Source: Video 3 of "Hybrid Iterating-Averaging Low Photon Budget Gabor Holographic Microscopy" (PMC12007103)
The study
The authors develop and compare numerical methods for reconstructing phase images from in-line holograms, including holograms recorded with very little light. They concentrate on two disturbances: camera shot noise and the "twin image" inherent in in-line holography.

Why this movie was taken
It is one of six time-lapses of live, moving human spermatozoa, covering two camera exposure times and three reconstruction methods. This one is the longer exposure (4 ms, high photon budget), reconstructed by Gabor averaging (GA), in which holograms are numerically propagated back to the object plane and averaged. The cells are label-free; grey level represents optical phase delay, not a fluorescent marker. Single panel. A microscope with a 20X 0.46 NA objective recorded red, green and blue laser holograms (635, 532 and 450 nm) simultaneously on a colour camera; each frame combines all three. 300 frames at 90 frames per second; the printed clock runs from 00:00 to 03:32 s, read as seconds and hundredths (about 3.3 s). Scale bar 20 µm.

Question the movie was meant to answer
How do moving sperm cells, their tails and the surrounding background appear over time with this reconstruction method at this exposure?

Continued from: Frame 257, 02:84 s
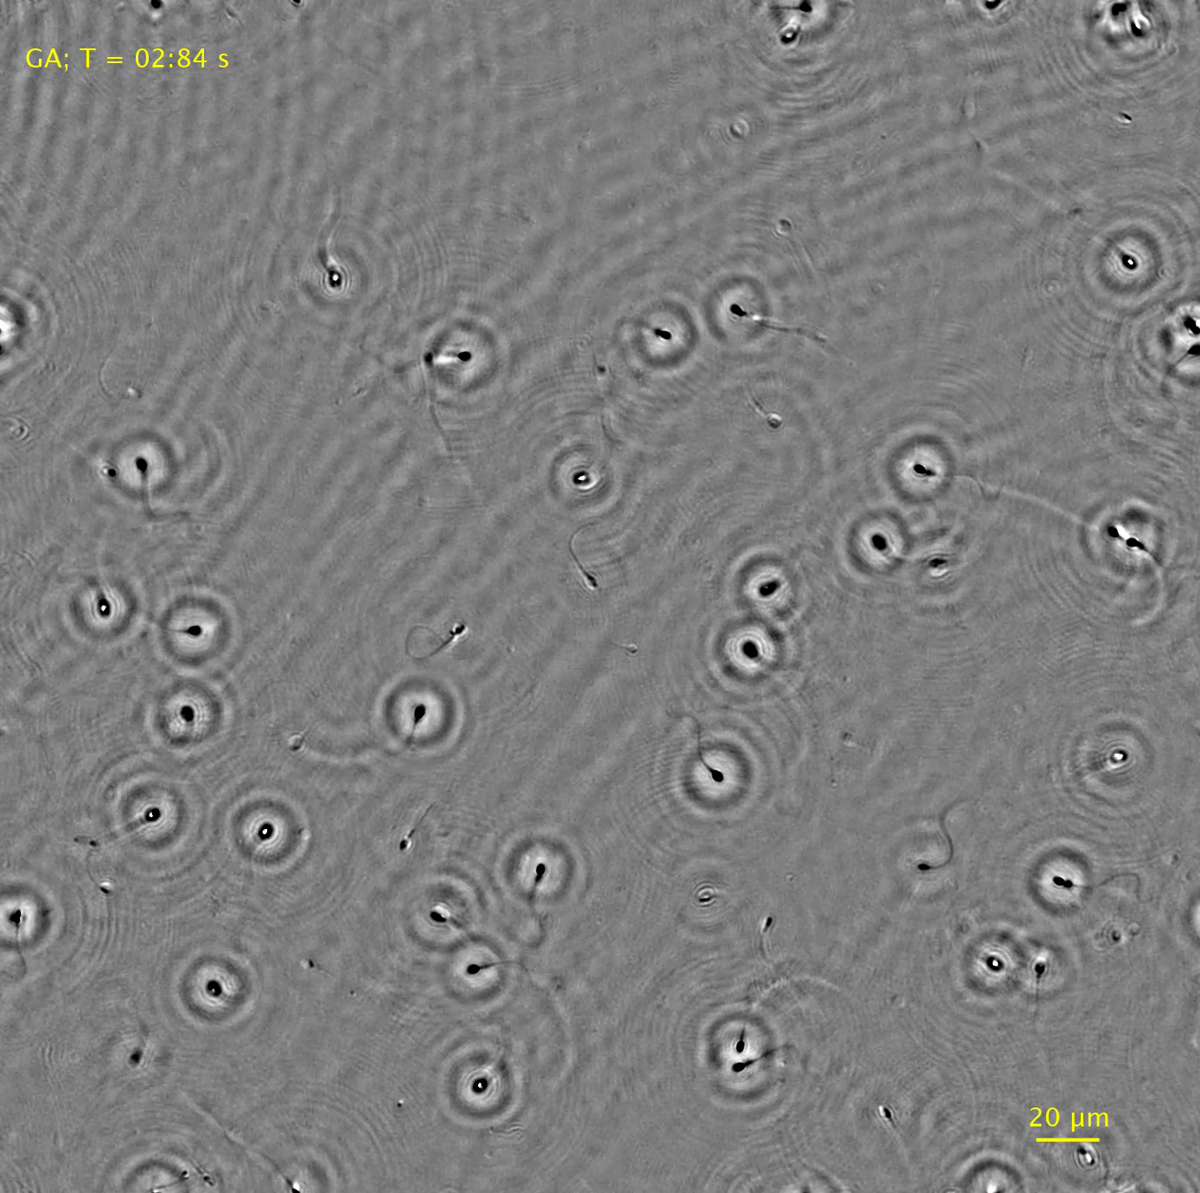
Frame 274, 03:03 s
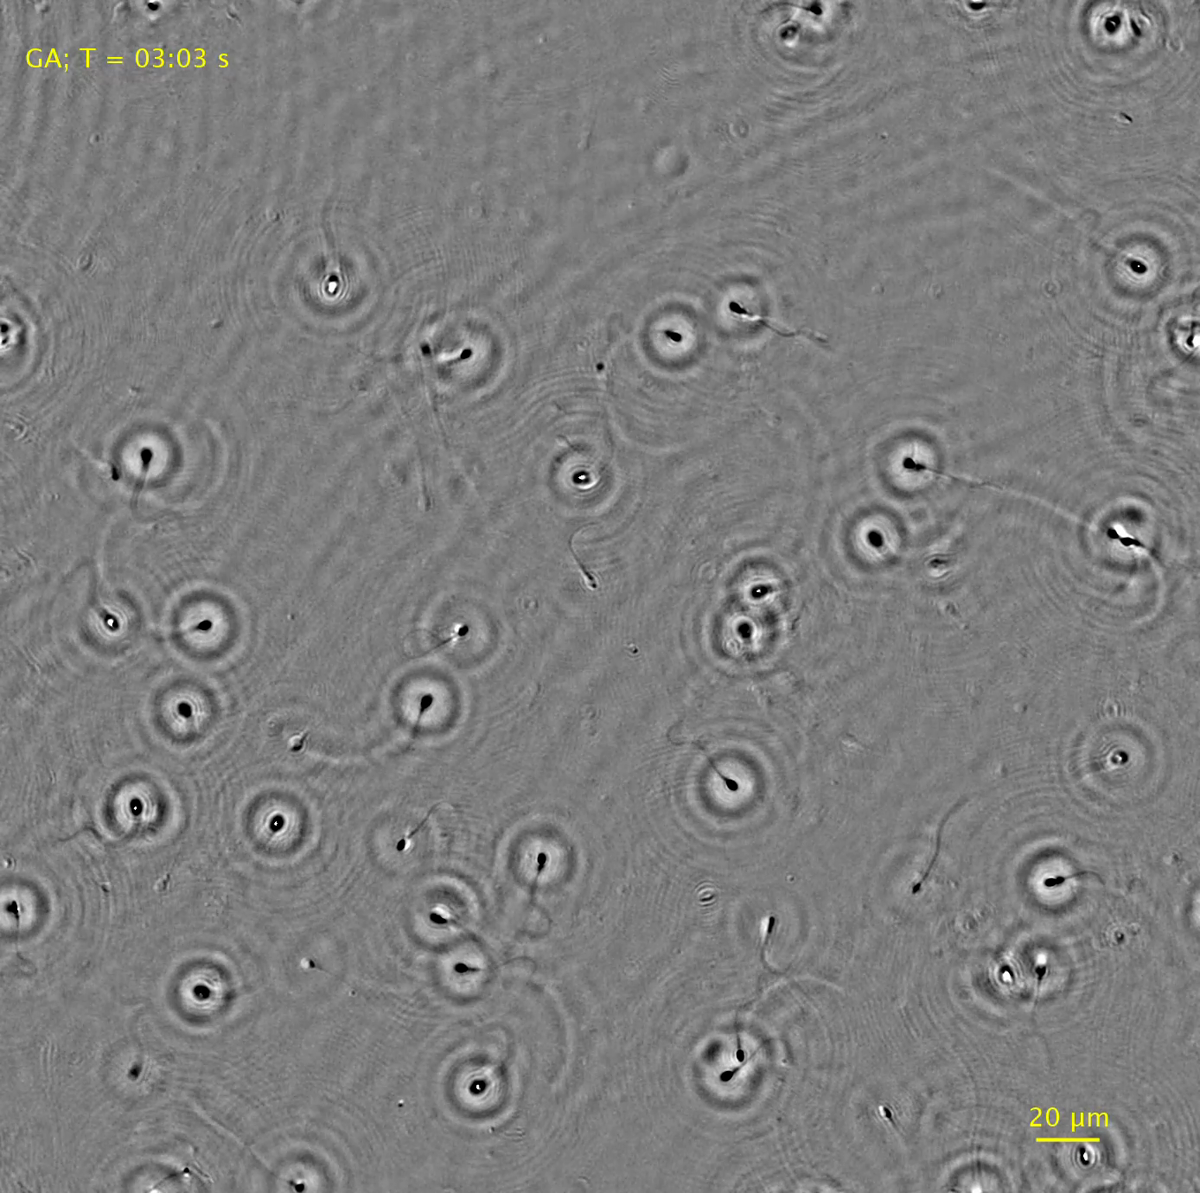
The lower-right sperm completes another slow flagellar stroke. Its deep S-bend opens within about 0.07 s, pushing the head roughly 7 µm away from the tail, and the flagellum then stays nearly straight. The previous straightening came about 0.3 s earlier, but before that this cell lay nearly straight for about half a second, so its strokes are irregular and far slower than the swimmers' 7–11 beats per second. Repetition in both directions favours dynein-driven bending over passive recoil alone.

Swimmers still gain about 3–6 µm (roughly 15–35 µm/s net). The crossing pair toward the lower right has passed its closest approach and parts slightly, to about 7–8 µm, on separate headings, so contact did not bind them. Right of centre, another pair closes from about 20 to 13 µm, mainly because the lower sperm swims toward its neighbour. At the far right, a curving swimmer has slowed to under 10 µm/s as it comes within about 5 µm of a stuck sperm.

The restrained lower-left head turns bright-centred almost in place, then darkens and swings about 5 µm as its tail bends, so rolling or a depth change precedes this displacement. The looped tail narrows as its head rings return.

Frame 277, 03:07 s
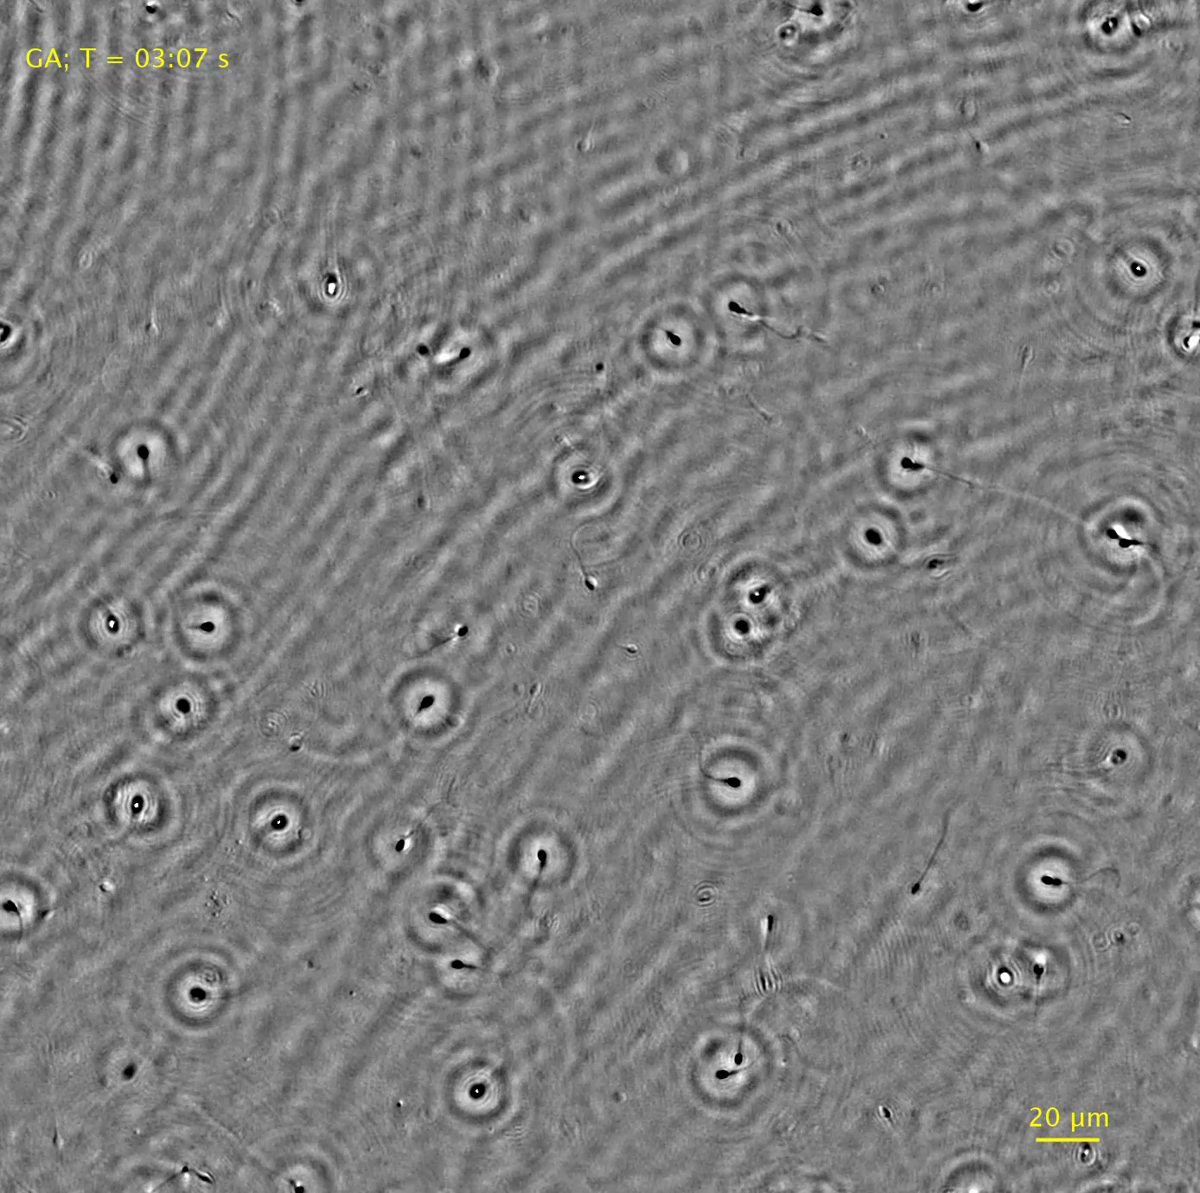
Too little time has passed for much travel, but the swimmers' beats continue: most heads move only about 1–2 µm in 0.04 s, part of it side-to-side swing. The sperm heading down just right of centre swings its head from a steep tilt to nearly horizontal, with the near part of its tail turning alongside. That is roughly half of the 0.09 s cycle seen before, so its beat tempo probably still holds.

The approaching pair right of centre closes slightly, from about 13 to 11–12 µm, while the crossing pair toward the lower right stays about 7 µm apart, with no sign of binding yet. The slow-cycling lower-right sperm keeps its flagellum nearly straight and its head in place, consistent with a pause between bends. The central sperm's head also stays fixed beneath its arched tail.

Background fringes strengthen abruptly in the last frame and mask faint distal tails, so their fading does not show that beating stopped.

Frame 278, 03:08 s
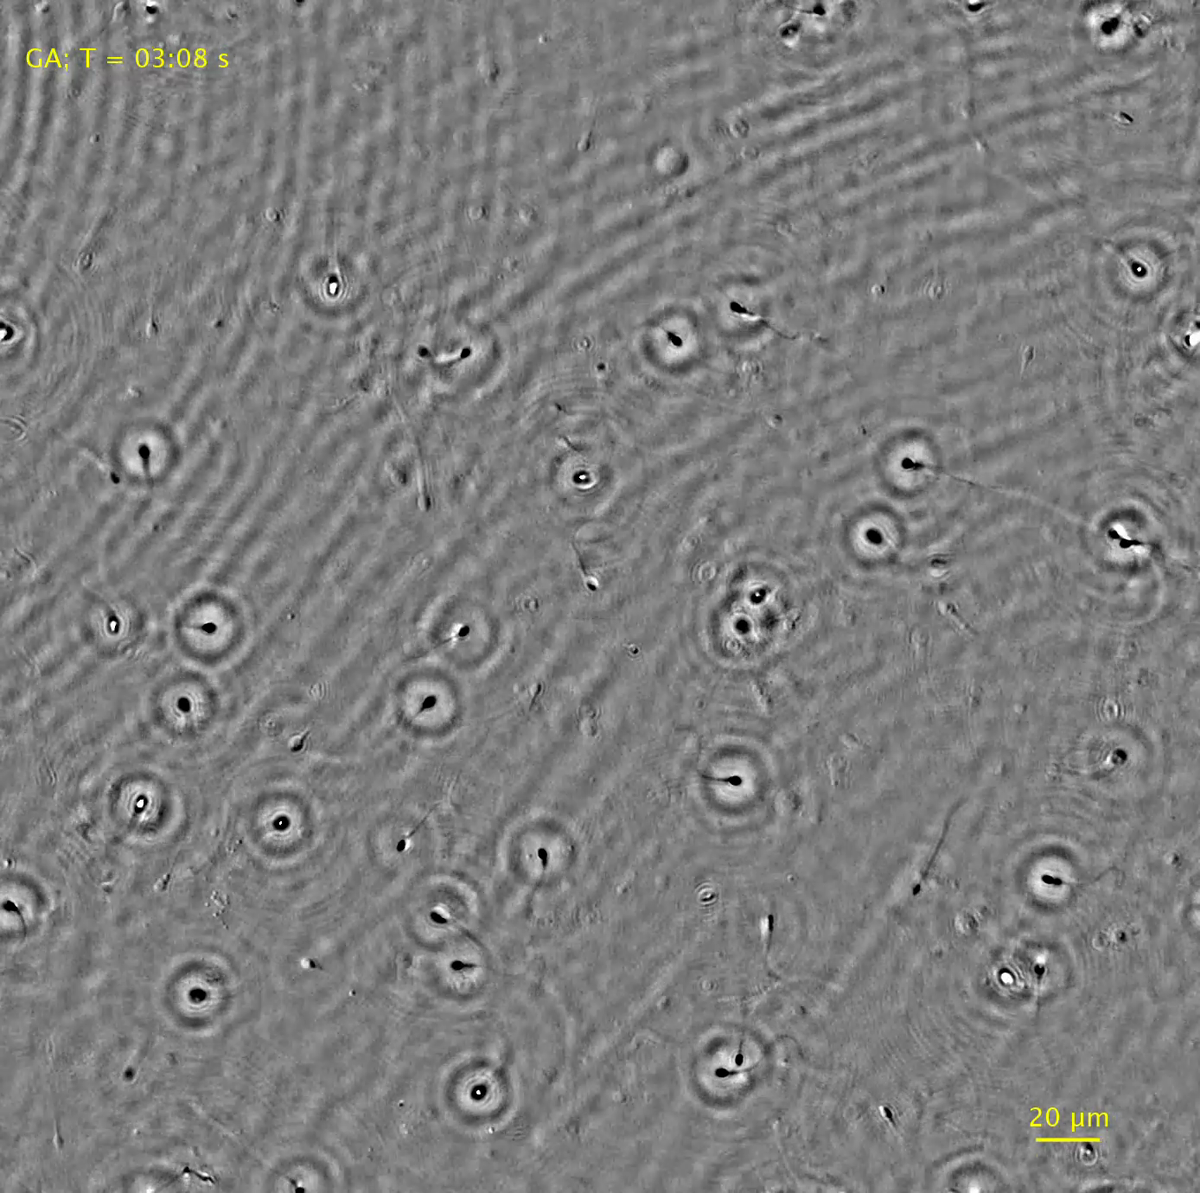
Only about 0.01 s has passed, roughly an eighth of a fast swimmer's beat, so the sperm have barely had time to move. At their earlier speeds they should gain about 0.3–0.5 µm, and the heads indeed shift by less than about 1 µm. The sperm just right of centre keeps its head nearly horizontal, the approaching pair stays about 11 µm apart, and the crossing pair stays near 7 µm. The slow-cycling lower-right flagellum remains almost straight, still consistent with a pause, and the central sperm keeps its arched tail around a fixed head.

A faint, sperm-sized form, with a head-like end about 4 µm wide and a tail-like line of some 35 µm, becomes clear left of centre, below two neighbouring heads. No sperm could swim in or grow a tail so quickly, so it was probably already there. A motionless cell would largely cancel when the averaged background is removed and show only when the illumination shifts; debris could do the same. A tail also emerges above a head at left, supporting the earlier view that the fading of flagella was masking, not stopped beating.

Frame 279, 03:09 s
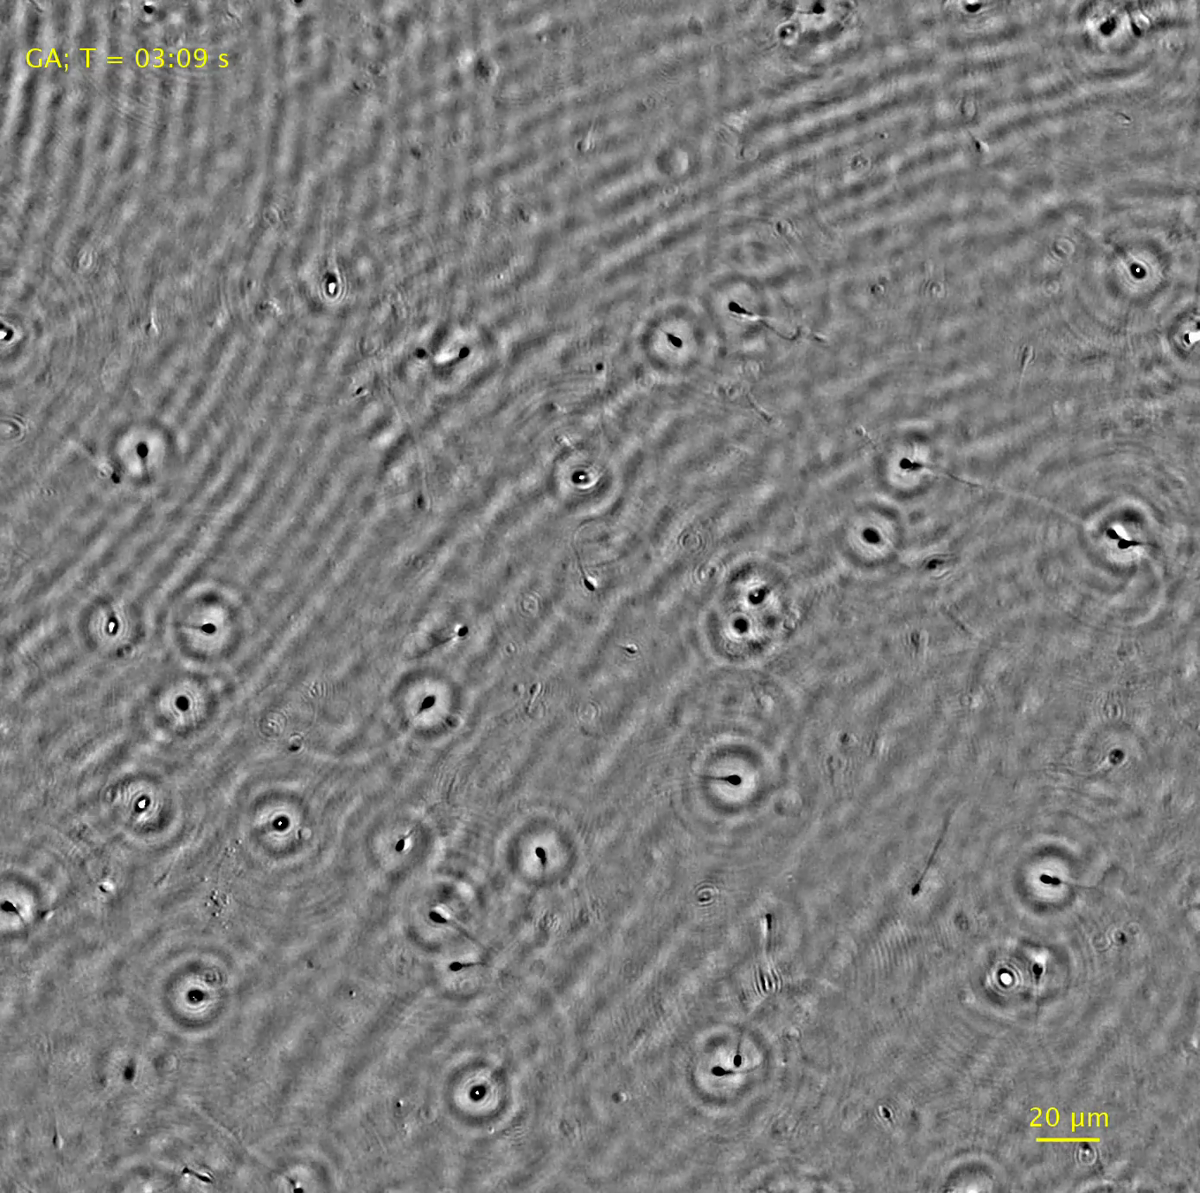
The sperm have had only one more frame, about 0.01 s, so the fast swimmers have completed roughly a tenth of a beat. Most heads shift by no more than about 1 µm, in line with their earlier speeds. The approaching pair right of centre stays about 10–11 µm apart and the crossing pair near 7 µm. At lower right, the slow-cycling sperm keeps its flagellum nearly straight, still compatible with a pause.

The central sperm's head stays fixed beneath its arched tail and keeps both its dark and its bright parts, as expected for a cell that has gone through only about a twelfth of its own slower beat.

The faint elongated form left of centre remains in place but dims as background fringes strengthen, supporting the view that its sudden appearance reflected visibility, not arrival. Above the central cells, another sperm's wavy distal tail becomes clearer around an almost unmoved head, again too little time to call it a new bend.

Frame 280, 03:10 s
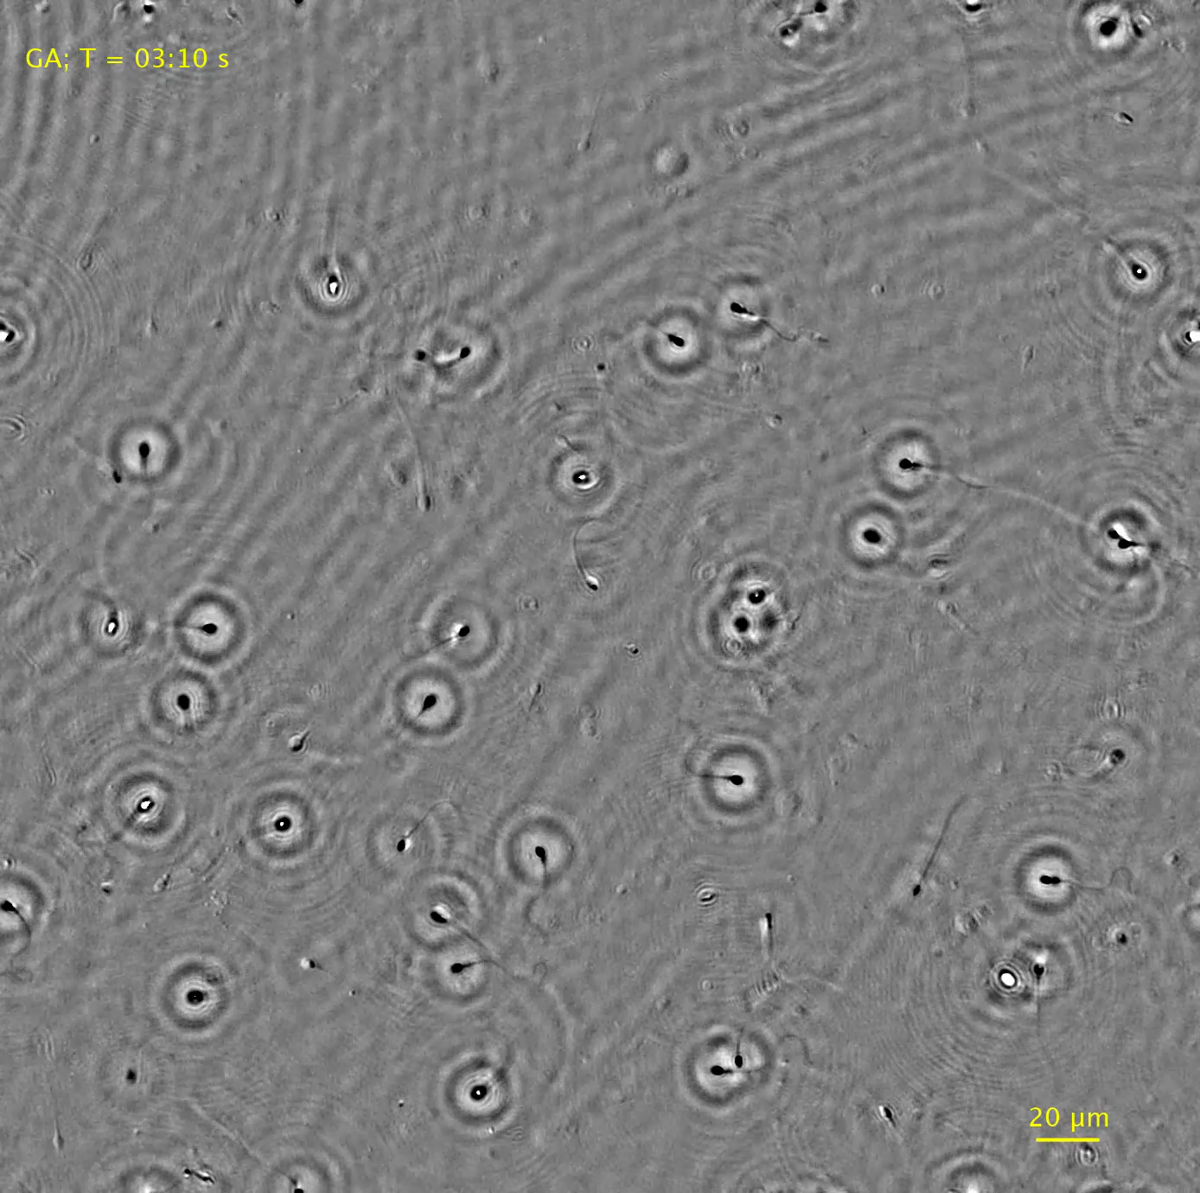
The sperm have had only about 0.01 s more, so even fast swimmers complete about a tenth of a beat, and most heads shift by no more than about 1 µm. The approaching pair right of centre stays about 10 µm apart, the crossing pair stays near 7 µm, and the slow-cycling lower-right sperm keeps its flagellum nearly straight.

Background fringes weaken in this frame, and thin dark flagella reappear, including the short, kinked tail behind one of the lower-central sperm. Flagella cannot regrow or all change beat phase together this quickly, so masking still explains their earlier fading. The longer pale arc nearby is not a flagellum: it lies on the path a head swam, a residue of averaged background, and so records where a cell has been rather than how its tail bends.

The faint elongated form left of centre also stays visible in the same place. The central sperm keeps its arched tail and the bright part of its head, with no sign of a sudden roll. The wavy tail above it keeps its shape, giving no evidence of a new bend.

